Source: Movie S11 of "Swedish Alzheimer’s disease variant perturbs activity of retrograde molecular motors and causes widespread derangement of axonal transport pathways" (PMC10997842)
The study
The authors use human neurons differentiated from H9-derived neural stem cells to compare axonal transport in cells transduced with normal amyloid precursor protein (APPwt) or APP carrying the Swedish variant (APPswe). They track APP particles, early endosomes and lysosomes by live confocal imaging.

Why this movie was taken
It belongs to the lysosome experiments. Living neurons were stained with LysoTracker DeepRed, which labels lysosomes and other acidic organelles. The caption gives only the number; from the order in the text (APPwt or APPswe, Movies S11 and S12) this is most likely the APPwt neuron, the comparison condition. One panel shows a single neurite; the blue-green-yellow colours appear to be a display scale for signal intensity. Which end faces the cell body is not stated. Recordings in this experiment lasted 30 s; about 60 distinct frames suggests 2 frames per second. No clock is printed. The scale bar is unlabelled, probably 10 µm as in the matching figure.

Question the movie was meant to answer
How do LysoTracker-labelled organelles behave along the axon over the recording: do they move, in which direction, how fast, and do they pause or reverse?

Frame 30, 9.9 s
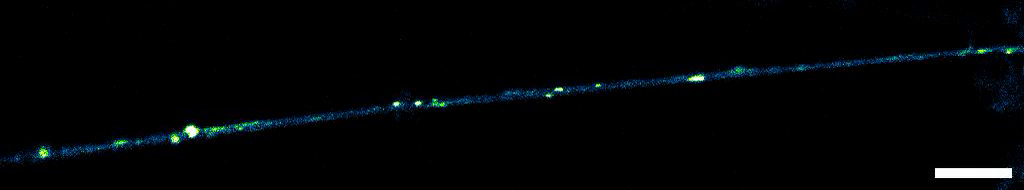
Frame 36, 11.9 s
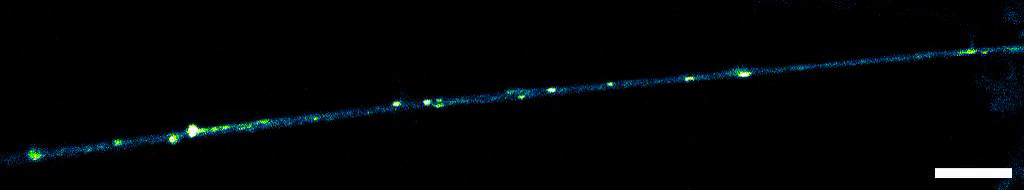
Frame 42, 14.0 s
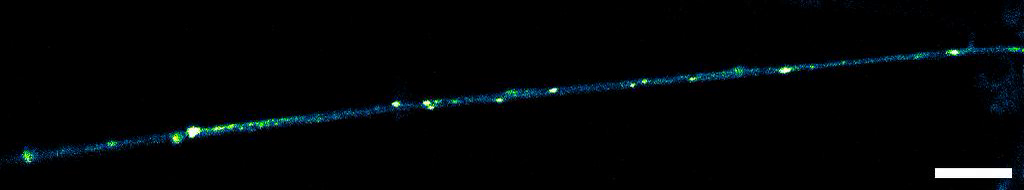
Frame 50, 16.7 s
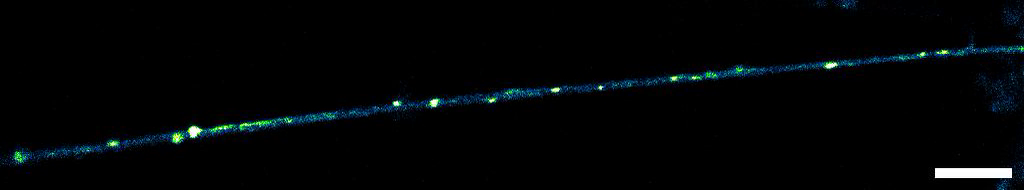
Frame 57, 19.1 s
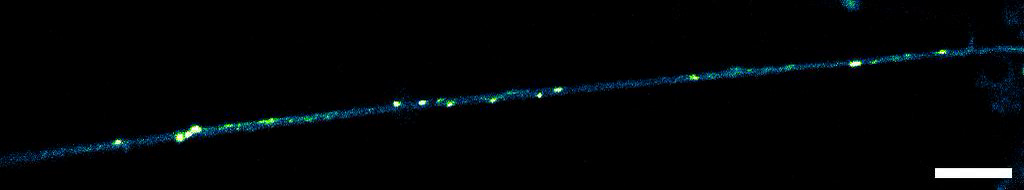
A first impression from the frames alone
Two slow organelles meet, merge optically, and seem to rebound rather than pass. Seen: one spot creeps outward and another creeps inward from slightly further out until they form one spot at about 16-17.7 s. By 18.8-20.5 s two main spots leave in opposite directions, with a dim signal between them. The inner spot appears on the upper edge and the outer on the lower edge both before and after contact, so their order seems preserved. By the side-offset logic used in the notes for passing events, this points to both reversing. Inference: it may be a collision, or a brief fusion and fission that resets motor direction. This differs from the fast travellers, which cross without reversing.

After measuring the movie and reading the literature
Two acidic organelles meet, touch, then turn back
In one human nerve fibre, two slowly moving lysosome-like organelles meet, briefly look like one spot and leave in opposite directions without swapping places, but their turns come about 3.5 seconds apart and turns are so common here that chance explains them well.

Cause first: whether contact made these organelles turn cannot be settled from one event, and the tests that could be run did not support it. What is seen is one meeting of one pair in one axon.

A bright organelle near the upper edge of the axon creeps outward at about 0.23 µm/s. A second, at the lower edge, condenses from a diffuse, elongated signal and moves inward. They overlap in a single blob at about 16.8-17.8 s and separate in opposite directions. Order is kept: afterwards the left one is still upper and brighter, the right one still lower and dimmer (offsets -1.4 to -2.2 px and +3.5 to +2.8 px). In a clear pass elsewhere brightness stays with the mover, so a pass would have shown. The static neighbour moves by only 0.55 px SD.

Three details change the first reading. The dim signal left between the two is a third organelle, present beforehand. The turns are staggered: the lower organelle turns outward at 14.7 s, the upper one moves outward alongside it and turns at 18.3 s. The upper one then leaves in a single 0.5 s step of about 1.4 µm.

Turning is common: 20 reversals of at least 0.4 µm in about 199 organelle-seconds, near the paper's rate (Fig 7G). If the two organelles' turns are shifted randomly in time, both turn during their time together in 39% of trials. Across all 20 reversals, 12 lie within 10 px of another spot against 8.5 expected (p=0.10); outside this cluster 3 of 9 against 3.1. Two fast movers passed nine other spots without turning. Against my reading: the upper organelle stalls on contact, these tests have little power because spots are dense, and an error-prone automated test showed weak enrichment (p=0.015-0.08).

Fusion is not supported but not excluded. The lower and dim organelles end 14% and 22% dimmer, the upper one does not gain, and the static spot brightens 10%, so brightness is not a clean test. Saturation and the permeant dye limit it further.

The paper pools reversals and pauses; the parts I read show no encounters. Reversal after head-on collision and tandem motion are reported in COS-7 cells (PMC10645962), and endolysosomes pausing at collisions, usually then passing, are measured (PMC5482975). The other movies could not test a repeat. What is new is only the setting.

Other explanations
1. Contact-induced turn (steric block or tether), about 18%. For: A's stall, joint distal motion, fast release step. Against: staggered turns, 39% chance coincidence, and two fast movers passed 9 other spots (4 and 5) without turning (a tenth listed, s583 with mover H, is discarded because that spot had left).
2. Brief fusion and fission with content exchange, about 5%. For: a single blob for 1-1.5 s; B and C end dimmer. Against: A does not gain; brightness and sides remain distinct; A-B spacing in the blob is near the optical limit. Saturation and a membrane-permeant dye prevent exclusion; a two-colour cargo test cannot be done here.
3. Passing with swapped identities, about 4%. Side and brightness would both have to swap. A's 11 px step between two images is the weakest link.
4. Local sway or sliding as sole cause, about 3%. For: B's later velocity correlates with two distant slow spots (r=0.54, 0.48; short, autocorrelated). Against: a static spot 30-40 px away does not move and A goes the opposite way.
5. Compression, repeated frames or drift: rejected.

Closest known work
Nearest opened: PMC10645962 (passages): label-free iSCAT in COS-7; a cargo changes direction after a head-on collision with another cargo and turns round at an obstacle; cargos move in tandem. Same: meeting, reversal, tandem motion. Differs: non-neuronal, dimeric cargo.
PMC5482975 (passages): endolysosome-vesicle collisions tracked in 3D with LysoTracker; 21/26 become passive on encounter, 23/26 show off-axis-like motion as they move past. Same: organelle class, pause at contact. Differs: outcome is mainly passing; not described as axons in what I read.
PMC10662051 (abstract only): vesicles with only dynein and kinesin-3 reverse without regulators.
PMC5026700 (abstract only): transient 'kissing' of late endosomes and lysosomes.
Left as new: only the setting, one such meeting in a human stem-cell-derived axon, cause untested.

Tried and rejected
First crop missed the axon; first script failed on an import. Automated reversal test: weak enrichment, full of linking swaps near x=200-290; replaced by hand-seeded tracks. I first counted nine reversals as 30 px or more from any FOLLOWED spot; against all DETECTED spots this fails (several lie within 4-20 px), so I withdraw it and use the shift test. I also withdraw 'group signal unchanged' as evidence of no exchange, since the static spot brightened 10%. Velocity correlations not relied on. Intensity fits during the merge discarded. Searches found no paper on paired reversals of axonal lysosomes at contact, within openly licensed titles and abstracts only.

